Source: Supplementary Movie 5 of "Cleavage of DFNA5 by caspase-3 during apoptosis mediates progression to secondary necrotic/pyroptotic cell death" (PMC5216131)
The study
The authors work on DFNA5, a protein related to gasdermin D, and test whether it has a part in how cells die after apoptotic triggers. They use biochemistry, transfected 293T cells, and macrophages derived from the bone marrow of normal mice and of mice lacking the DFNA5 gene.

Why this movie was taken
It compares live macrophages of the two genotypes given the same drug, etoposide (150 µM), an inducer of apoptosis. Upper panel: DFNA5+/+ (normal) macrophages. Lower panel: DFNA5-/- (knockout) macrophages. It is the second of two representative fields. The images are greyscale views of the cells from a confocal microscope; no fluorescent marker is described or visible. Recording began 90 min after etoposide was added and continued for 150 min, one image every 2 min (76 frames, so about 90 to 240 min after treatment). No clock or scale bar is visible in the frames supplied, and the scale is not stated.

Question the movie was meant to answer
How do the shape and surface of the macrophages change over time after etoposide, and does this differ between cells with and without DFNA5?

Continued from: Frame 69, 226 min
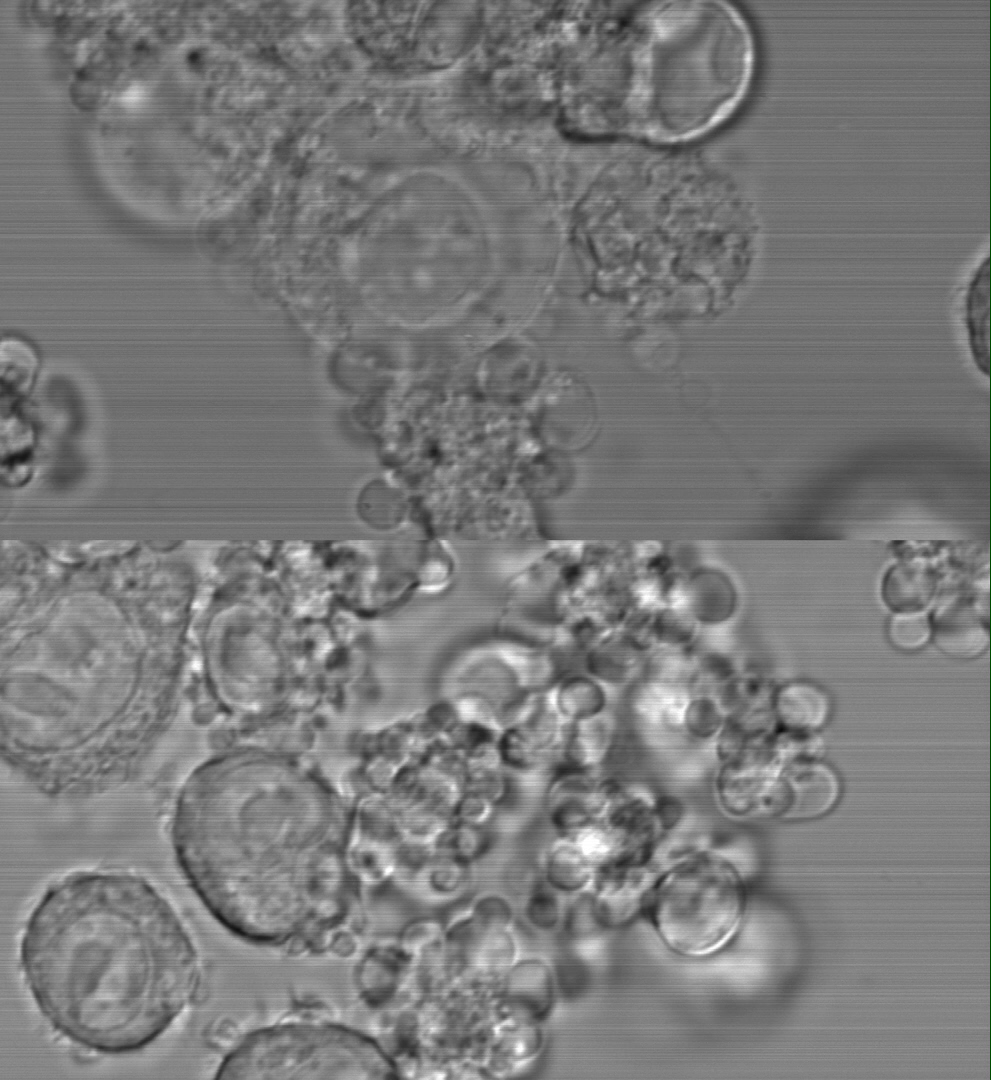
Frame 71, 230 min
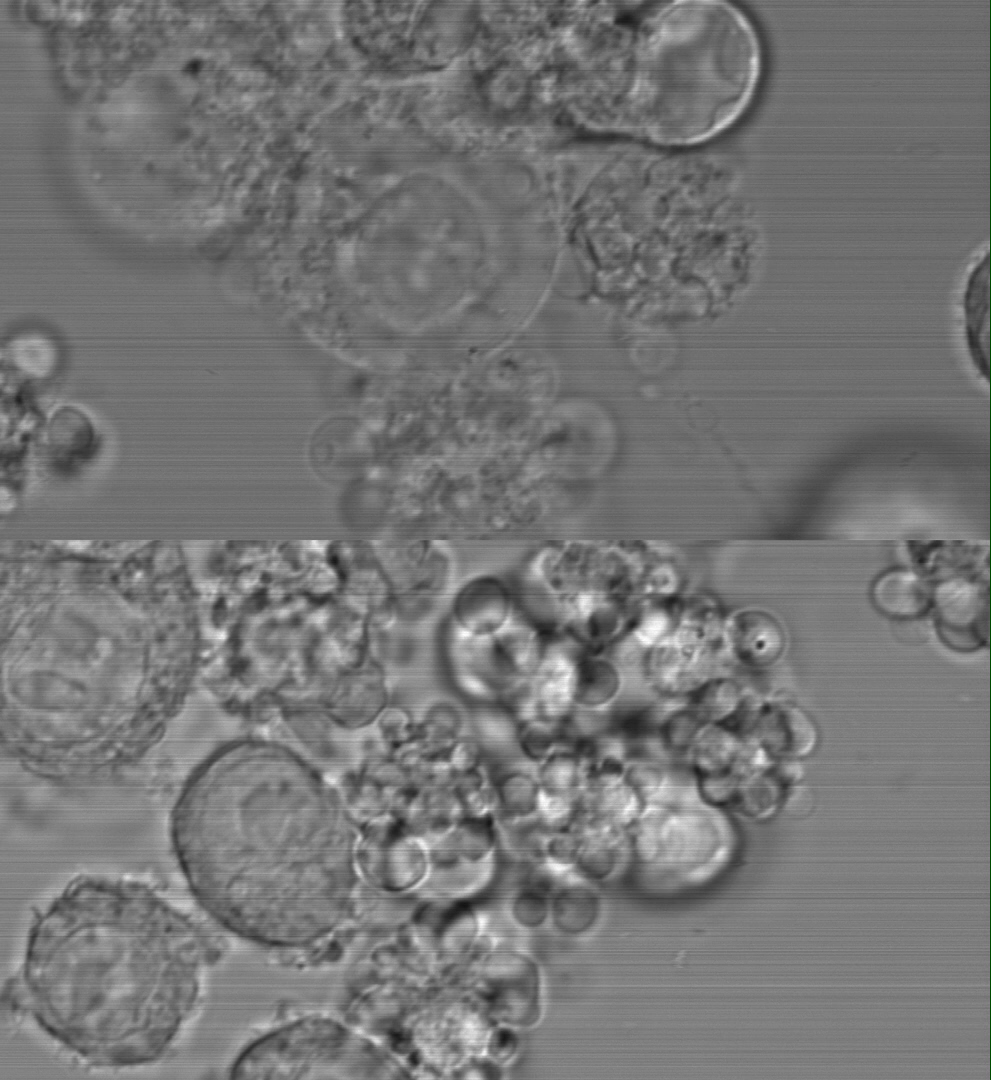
The ruptured lobed normal macrophage keeps losing contents and gives up contractile form. Its remaining dark edges fade by 228 minutes, so its lysis took a few minutes to complete after 224. The body then slackens and spreads, while its lobes become wider, thin-walled spheres. Water entry through a leaky membrane no longer restrained by cortex would explain this, and DFNA5 pores are a plausible but unmeasured cause.

The pale upper-left dome also broadens and fades, its curved edge now more than half again as wide as at 210 minutes, which favours swelling, though focus may contribute. The central normal cell is about 40% wider than at 180, with a long, smooth, thin border far from its round nuclear outline: a ballooned membrane over sparse contents. The first ruptured cell stays an inert granular remnant.

The knockout that turned ragged at 226 loses its nuclear outline by 230 and becomes a mottled mass with a side lobe. Other dying knockouts still exchange lobes between images and keep strong contrast, so they are probably still contractile and mostly sealed; none fades abruptly. A nucleated knockout becomes angular with fine projections, without clear blebbing.

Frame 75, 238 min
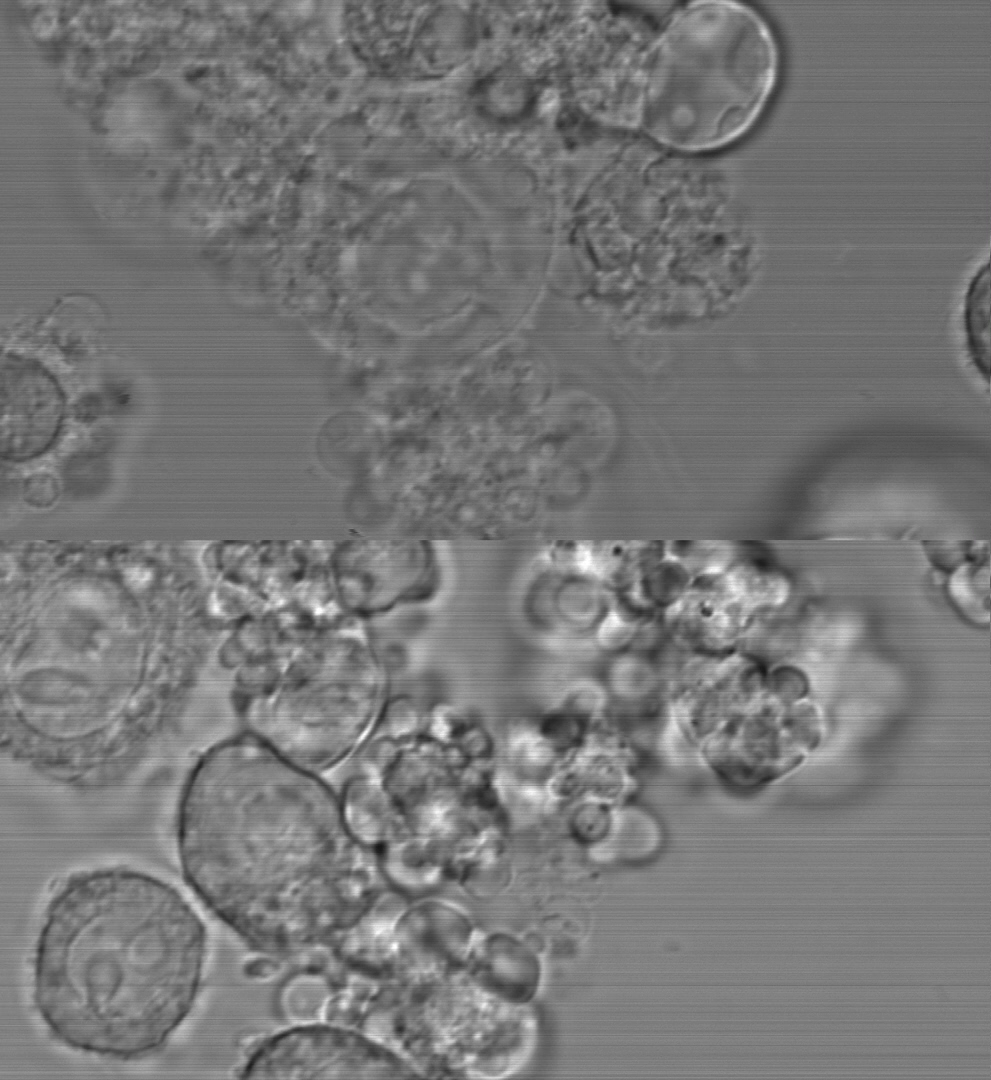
Loss of membrane integrity is spreading among normal macrophages. The smooth dome at the upper left fades between 232 and 236 minutes, leaving pale granular material, so that cell has probably leaked after swelling, though focus could contribute. The central cell's ballooned outline persists almost unchanged. At the field's edge, a round, nucleus-like body with pale, thin-walled vesicles comes into view by 236; it may be another lysed cell, but it moves in from outside, so its history is unknown. The upper-right normal cell still holds a crisp, clear lobe that has hardly grown since about 216, showing that a large blister can stay sealed for over 20 minutes.

Most dying knockouts keep contracting. The mottled one channels its contents into a sharp-edged oval by 232 to 234, which broadens by 238. But between 236 and 238 two small knockout vesicles disappear and a faint granular patch with thin-walled rounds emerges. Fragments may be leaking without DFNA5, as in ordinary secondary necrosis, or residue may be exposed as the cluster withdraws. This qualifies the picture of mostly sealed bodies.

One previously intact knockout tapers toward the debris and gains vesicles along that edge, suggesting early execution or attempted engulfment; another keeps its nucleus and smooths its border.

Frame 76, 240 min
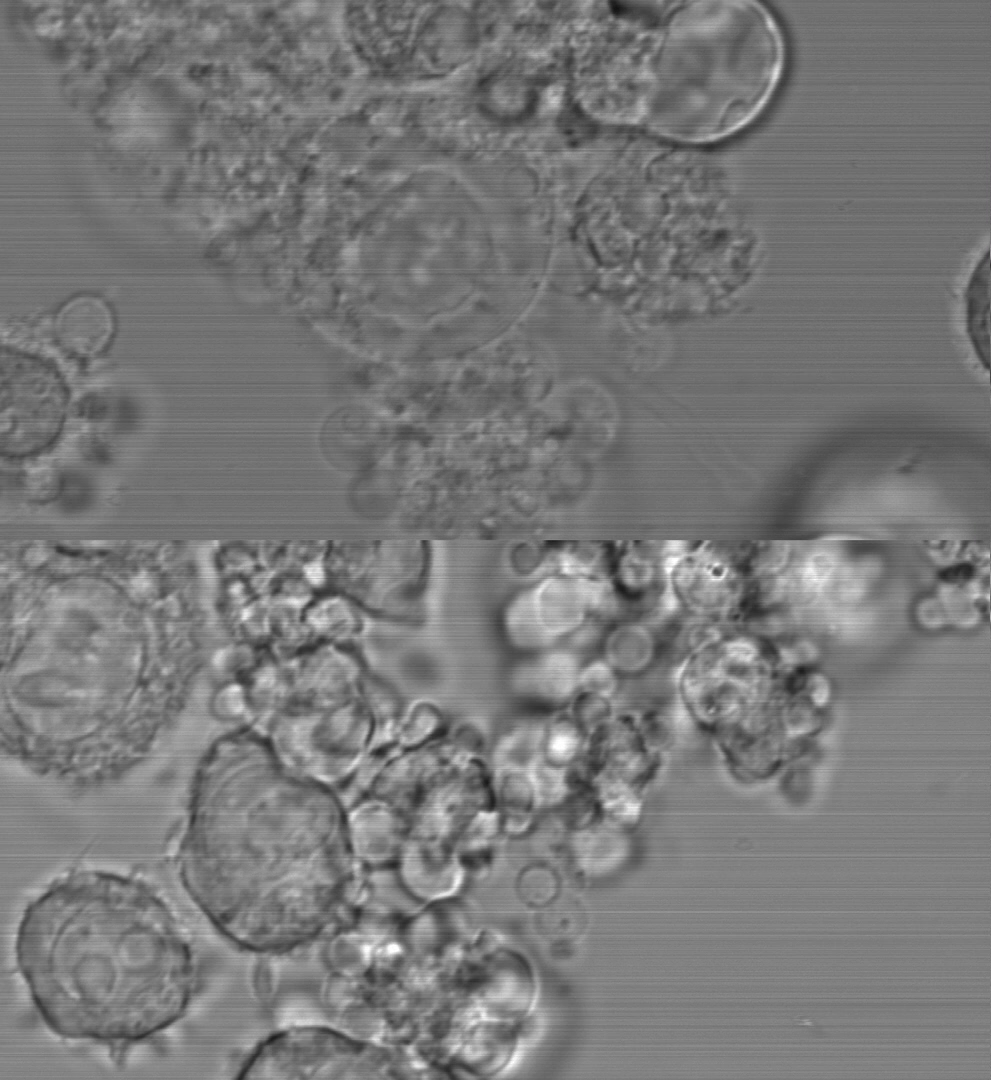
Dying knockout macrophages are still rearranging at the last image, while the ruptured normal cells lie almost still. The knockout rosette at the outer end of the debris becomes an elongated, lobed body with new side vesicles, and the mottled oval gives way to smaller, sharply bordered lobes. This suggests remaining contractility and membranes that still hold pressure. The pale normal remnants, ballooned or collapsed, barely change, as expected once the cytoplasm has escaped, though one normal neighbour keeps its crisp lobe.

The faint granular patch beside the knockout fragments is largely gone, leaving one clear-edged vesicle and one pale one, so leakage there remains uncertain. The knockout that had tapered and gained vesicles now has a continuous, smoother outline with curved surface folds, indented where a dying neighbour abuts it, and fewer vesicles along its edge. That argues against early execution.

In this field, DFNA5 is not needed for apoptotic contraction, but its presence goes with late swelling, paling and lysis. Asynchronous onset, few cells and no permeability marker limit that conclusion.

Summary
Etoposide-induced DNA damage probably activates caspase-3, which makes actomyosin squeeze the cell into blebs and fragments. Cleaved DFNA5 may then open the membrane. Caspases and pores are not labelled here. From 90 to about 112 min, macrophages of both genotypes stay intact, some with ruffling edges. The first normal cell blebs by 116 min and two knockouts by 126; others follow one by one, each changing within minutes. From about 134 min knockouts break into rounded bodies that exchange lobes until 240, most keeping strong contrast and sharp borders. Several normal cells fragment similarly, then fail. The first to bleb turns pale and granular between 208 and 210, and the lobed cluster between about 224 and 228. The central normal cell never fragments: from about 192 min it balloons, becoming about a quarter wider than at 180 by 210 and about 40% wider by 230, while its internal contrast halves. The upper-left cell swells into a dome that fades by 236. These remnants then lie nearly still. At least three knockouts still look intact at 240.

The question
Partly answered. Blebbing, contraction and fragmentation occur with or without DFNA5 (170 min frame), so early shape changes do not need it. The late stage differs. Normal cells swell or rupture, lose contrast and leave granular remnants, thin smooth membranes and thin-walled spheres (compare 202, 214 and 240), whereas knockout debris stays crisp and lobed (214, 240). In the other representative field, normal cells likewise balloon into pale, smooth bubbles, and no knockout was seen to do so. This fits DFNA5 promoting secondary necrosis after apoptosis, as GSDME (another name for DFNA5) knockdown in cisplatin-treated mouse macrophages suggests (PMC6797504). Other triggers can differ: it was dispensable after NLRC4/caspase-8 apoptosis (PMC5830643). Limits are the few cells, asynchronous onset, possible focus effects and no permeability dye. Some knockout fragments may have leaked around 238, and one normal cell keeps a crisp lobe at 240. A pale, granular body without a visible nucleus lies between the upper normal cells from about 100 min; whether it had already lysed is unknown.

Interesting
First, the delay before lysis is long but the break can be sudden. The first normal cell blebbed by 116 min, shrank until about 150, slowly regained its original width, then lost contrast within two minutes around 210. Pores may have to outpace membrane repair. The timing is fairly certain, the mechanism speculative. Image propidium iodide with a caspase-3 reporter, with and without ESCRT-III inhibition.

Second, the central normal cell balloons and pales while keeping a round nucleus that does not grow, without sustained blebbing or fragmentation. It might leak before contractile breakdown, by DFNA5 pores or another necrotic route. Confidence is good for the widening, low for the cause; flattening could add to it. Z-stacks with a cytosolic marker, a permeability dye and caspase inhibition would separate these.

Third, nucleated knockout macrophages touch apoptotic debris for over half an hour (202 to 240 min) without clearly engulfing it. Etoposide may impair phagocytosis, or sealed lobes still joined to a large, contractile body may resist uptake. Confidence is moderate for the observation, low for the cause. Offer labelled apoptotic bodies to treated and untreated macrophages of both genotypes.

